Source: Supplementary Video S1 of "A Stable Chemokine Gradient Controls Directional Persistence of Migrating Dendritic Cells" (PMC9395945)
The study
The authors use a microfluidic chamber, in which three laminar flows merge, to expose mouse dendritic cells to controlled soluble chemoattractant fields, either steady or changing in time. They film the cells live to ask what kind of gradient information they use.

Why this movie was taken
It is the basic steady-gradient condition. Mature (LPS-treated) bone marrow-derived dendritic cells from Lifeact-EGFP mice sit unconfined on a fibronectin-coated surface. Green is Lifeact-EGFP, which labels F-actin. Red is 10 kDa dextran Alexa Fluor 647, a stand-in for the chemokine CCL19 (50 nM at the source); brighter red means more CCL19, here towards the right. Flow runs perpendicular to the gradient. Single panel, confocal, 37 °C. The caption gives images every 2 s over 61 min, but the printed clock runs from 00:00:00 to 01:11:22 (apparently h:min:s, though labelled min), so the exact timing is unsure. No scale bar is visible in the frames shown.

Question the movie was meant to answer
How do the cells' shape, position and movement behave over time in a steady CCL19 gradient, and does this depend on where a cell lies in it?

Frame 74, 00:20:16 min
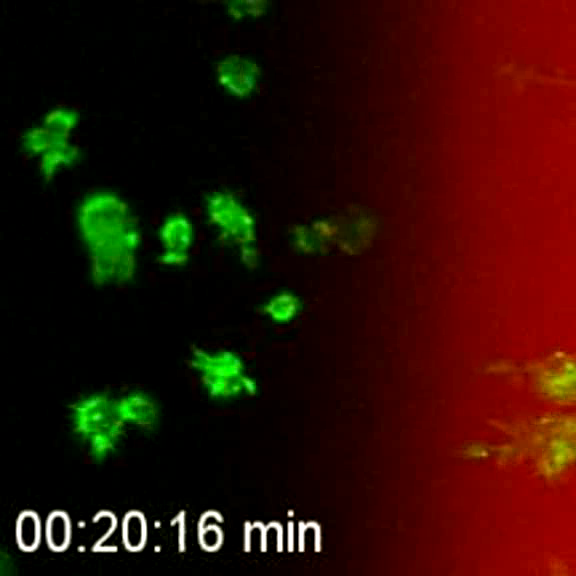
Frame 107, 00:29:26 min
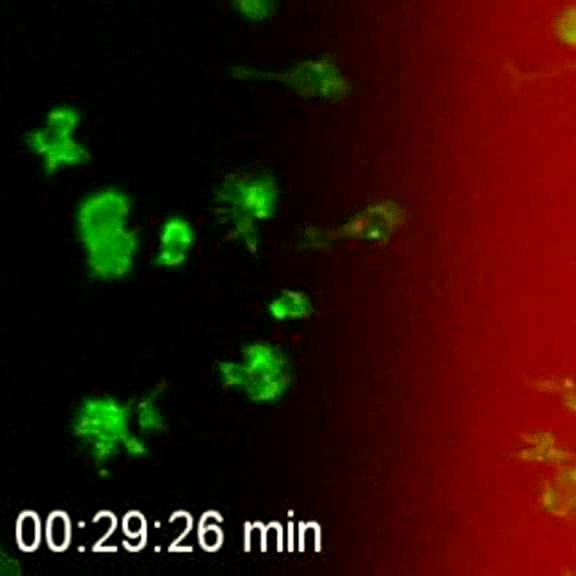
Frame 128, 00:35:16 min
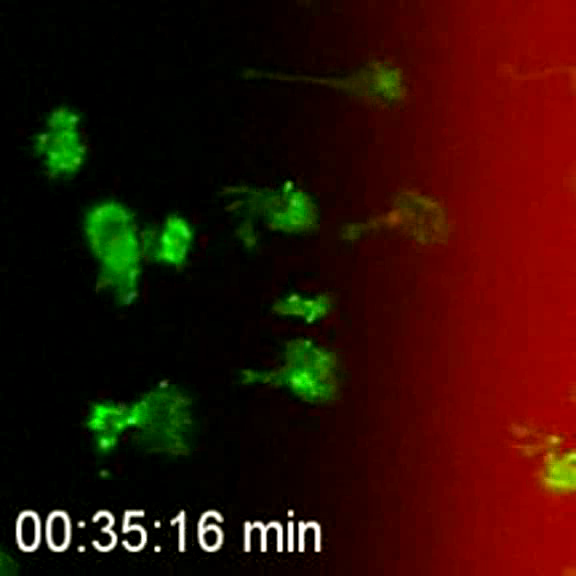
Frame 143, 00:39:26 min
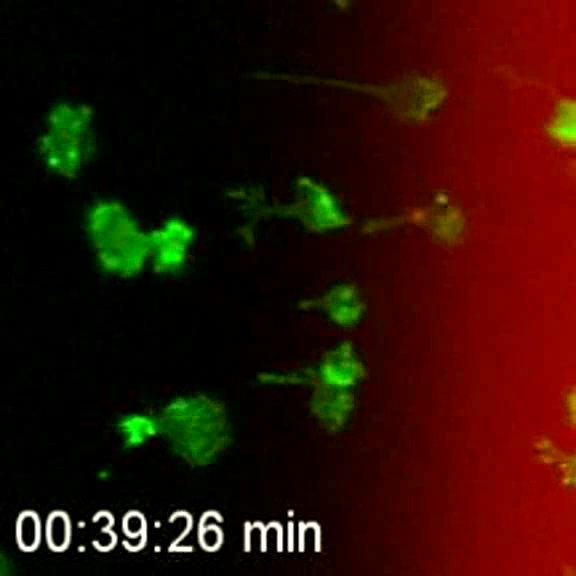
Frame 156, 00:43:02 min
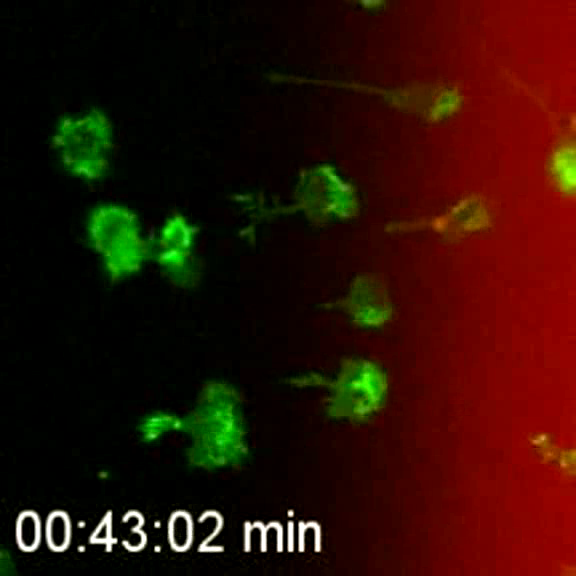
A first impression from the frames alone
Recruitment spreads down-gradient as a slow, mostly distance-ordered wave under a nearly steady dextran profile. Seen: cells on the rise move first. The foot cell follows at about 18-20 min, the rounded and spiked cells just below the rise at about 24-29 min, the fan cell at about 32-39 min, and the farthest cell and large pair cell at about 43-49 min. Dextran drifts outward by much less than a cell width over this time. Known: CCR7 signalling acts within seconds to minutes, so delays of tens of minutes at a steady dose are unexpected. Mature dendritic cells can make chemoattractants, and leukocytes can relay signals. Inference: candidates are slow signal integration, a waiting-time (chance) process whose rate depends on local slope, a relay between cells, or slow arrival of CCL19 that dextran does not report.

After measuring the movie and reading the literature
Farther immune cells start chasing the signal later
In one film of dendritic cells in a chemical gradient, the 29 of 44 tracked cells that set off did so later the farther they sat from the source; a second film agrees loosely, and the cause was not tested.

What is untested comes first: no film here shows CCL19 itself, blocks a relay, or removes the receptor, so the cause of the delays is inference.

What is seen is that many dendritic cells sit in place, rounded or spiky, and then set off abruptly up the gradient. In the main movie all 11 followed cells start, in near, middle and far groups at roughly 17, 25-34 and 40-49 min on the printed clock for the cells off the rise. Start time falls with start position over all 11 (rho -0.78), but for the nine off the rise it is only suggestive (-0.62, p = 0.075), with plain exceptions. This movie alone does not establish a wave.

The standing-wave movie is stronger. Of 44 cells more than 90 px from the peak, 29 set off: 20 of 23 within 220 px and 9 of 21 beyond. Starters are ordered by distance (rho 0.83), on both sides, though cells at one distance can differ by half an hour, and a looser onset criterion loses the right side. Videos 3 and 4 do not repeat it cleanly. That is one clear repeat in three movies.

The "nearly steady dextran" claim needs correction. The main slope is steady, but the faint toe collapses in the first two minutes, creeps up, and steps at about frames 163-168 beside a flow glitch and the start of the pair cells. In Video 2, 15 of the 20 starters within 220 px set off with essentially no local dextran rise, and on the right side dextran is flat for about 20 min while cells at 150-220 px start at medians of 20 and 30 min. But 9 of 9 starters beyond 220 px had seen a rise. Background creep would make any late starter look so, but for these cells a changing field cannot be set aside.

The right side has less dextran at equal distance and starts later, which suits local dose or slope; statistically distance, dose and slope are not separable, and distance fits marginally best. A waiting time that lengthens as the signal weakens is the simplest reading (about 40%), with field change next (30%). CCL19 lagging behind dextran and cell-to-cell relay stay open.

The source paper compares 60-min totals between zones; Fig. 3's time-coloured tracks contain the ordering without analysis. Figs 1, 4-6 and Image2 were not opened. The nearest other paper opened, PMC8033042, describes a delayed DC "wave" explained by diffusion of the gradient. New here is per-cell start time against position in a flow-held gradient, in one film, after a short search.

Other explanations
1. The field itself changes (toe creep, drift, flow glitches). About 30% as the main cause. For: main-movie toe rises before late starts and steps at about f163-168 with the pair cells; 9 of 9 Video 2 starters beyond 220 px had a local rise, although background creeps up, so any late starter would show this. Against: on the right at 150-220 px dextran is flat over f10-60 (24.7 to 24.4; 16.0 to 15.5), yet median starts are 20 and 30 min; 15 of 20 starters within 220 px had essentially no rise.
2. CCL19 arriving later than dextran (surface binding, or uptake by cells). About 15%. For: PMC9234131 shows dextran can misreport CCR7 ligands. Against: casein block, continuous flow; in Fig. S1A labelled CCL19 reaches slightly farther out than dextran, time point not given. Not tested here.
3. Relay between cells (LTB4 or other). About 5-10%. For: front-like order. Against: flow perpendicular to the gradient should wash signals away; neighbour residual coupling is slightly positive but not significant (0.11 of variance, p = 0.24, 15 pairs), a weak test.
4. Recovery from the start-up transient (toe collapse, cells rounding over f1-12). About 5% alone: sets a common clock, does not explain order.
5. Tracking or display artefact. Under 5%: starts are visible in raw kymographs and a fixed speck shows no drift. Video 2 linking errors may add scatter.

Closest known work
Nearest opened: PMC9395945 (source): same data; reports that low-zone cells move less, not when they start.
Nearest other paper opened: PMC8033042 (keyword passages only): human DCs leave a well under agarose as a "wave" about 1 h after CCL19, matching dextran arriving by diffusion. Same: delayed DC recruitment to CCL19. Differs: the gradient itself arrives late; no per-cell start times in the passages read.
PMC9234131 (keyword passages only): dextran, CCL19 and CCL21 profiles differ in 3D collagen. Same: surrogate caveat. Differs: no flow, no onset analysis seen.
PMC6797211, PMC3355119: abstract openings only; not checked for start delays.
From memory, not opened: CCR7 as a CCL19 sink with self-generated gradients; neutrophil LTB4 relay; signal-to-noise in DC haptotaxis. Leads only.
Left as new: per-cell start time rising with distance (or weaker local dextran) in a flow-held gradient, counted in one film (29 starters of 44).

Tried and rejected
Common dextran threshold at onset: not supported in the main movie (about 20 grey levels at the foot cell's front, near zero at fan and far cells). Neighbour coupling: not significant. Distance, dextran and slope: not separable. Looser 6 px onset: right side of Video 2 not significant. Videos 3 and 4 automated sets: no order. Strict sphere linking fragmented tracks, replaced by looser linking. First Video 3/4 tracker returned nothing. A check failed on an import.

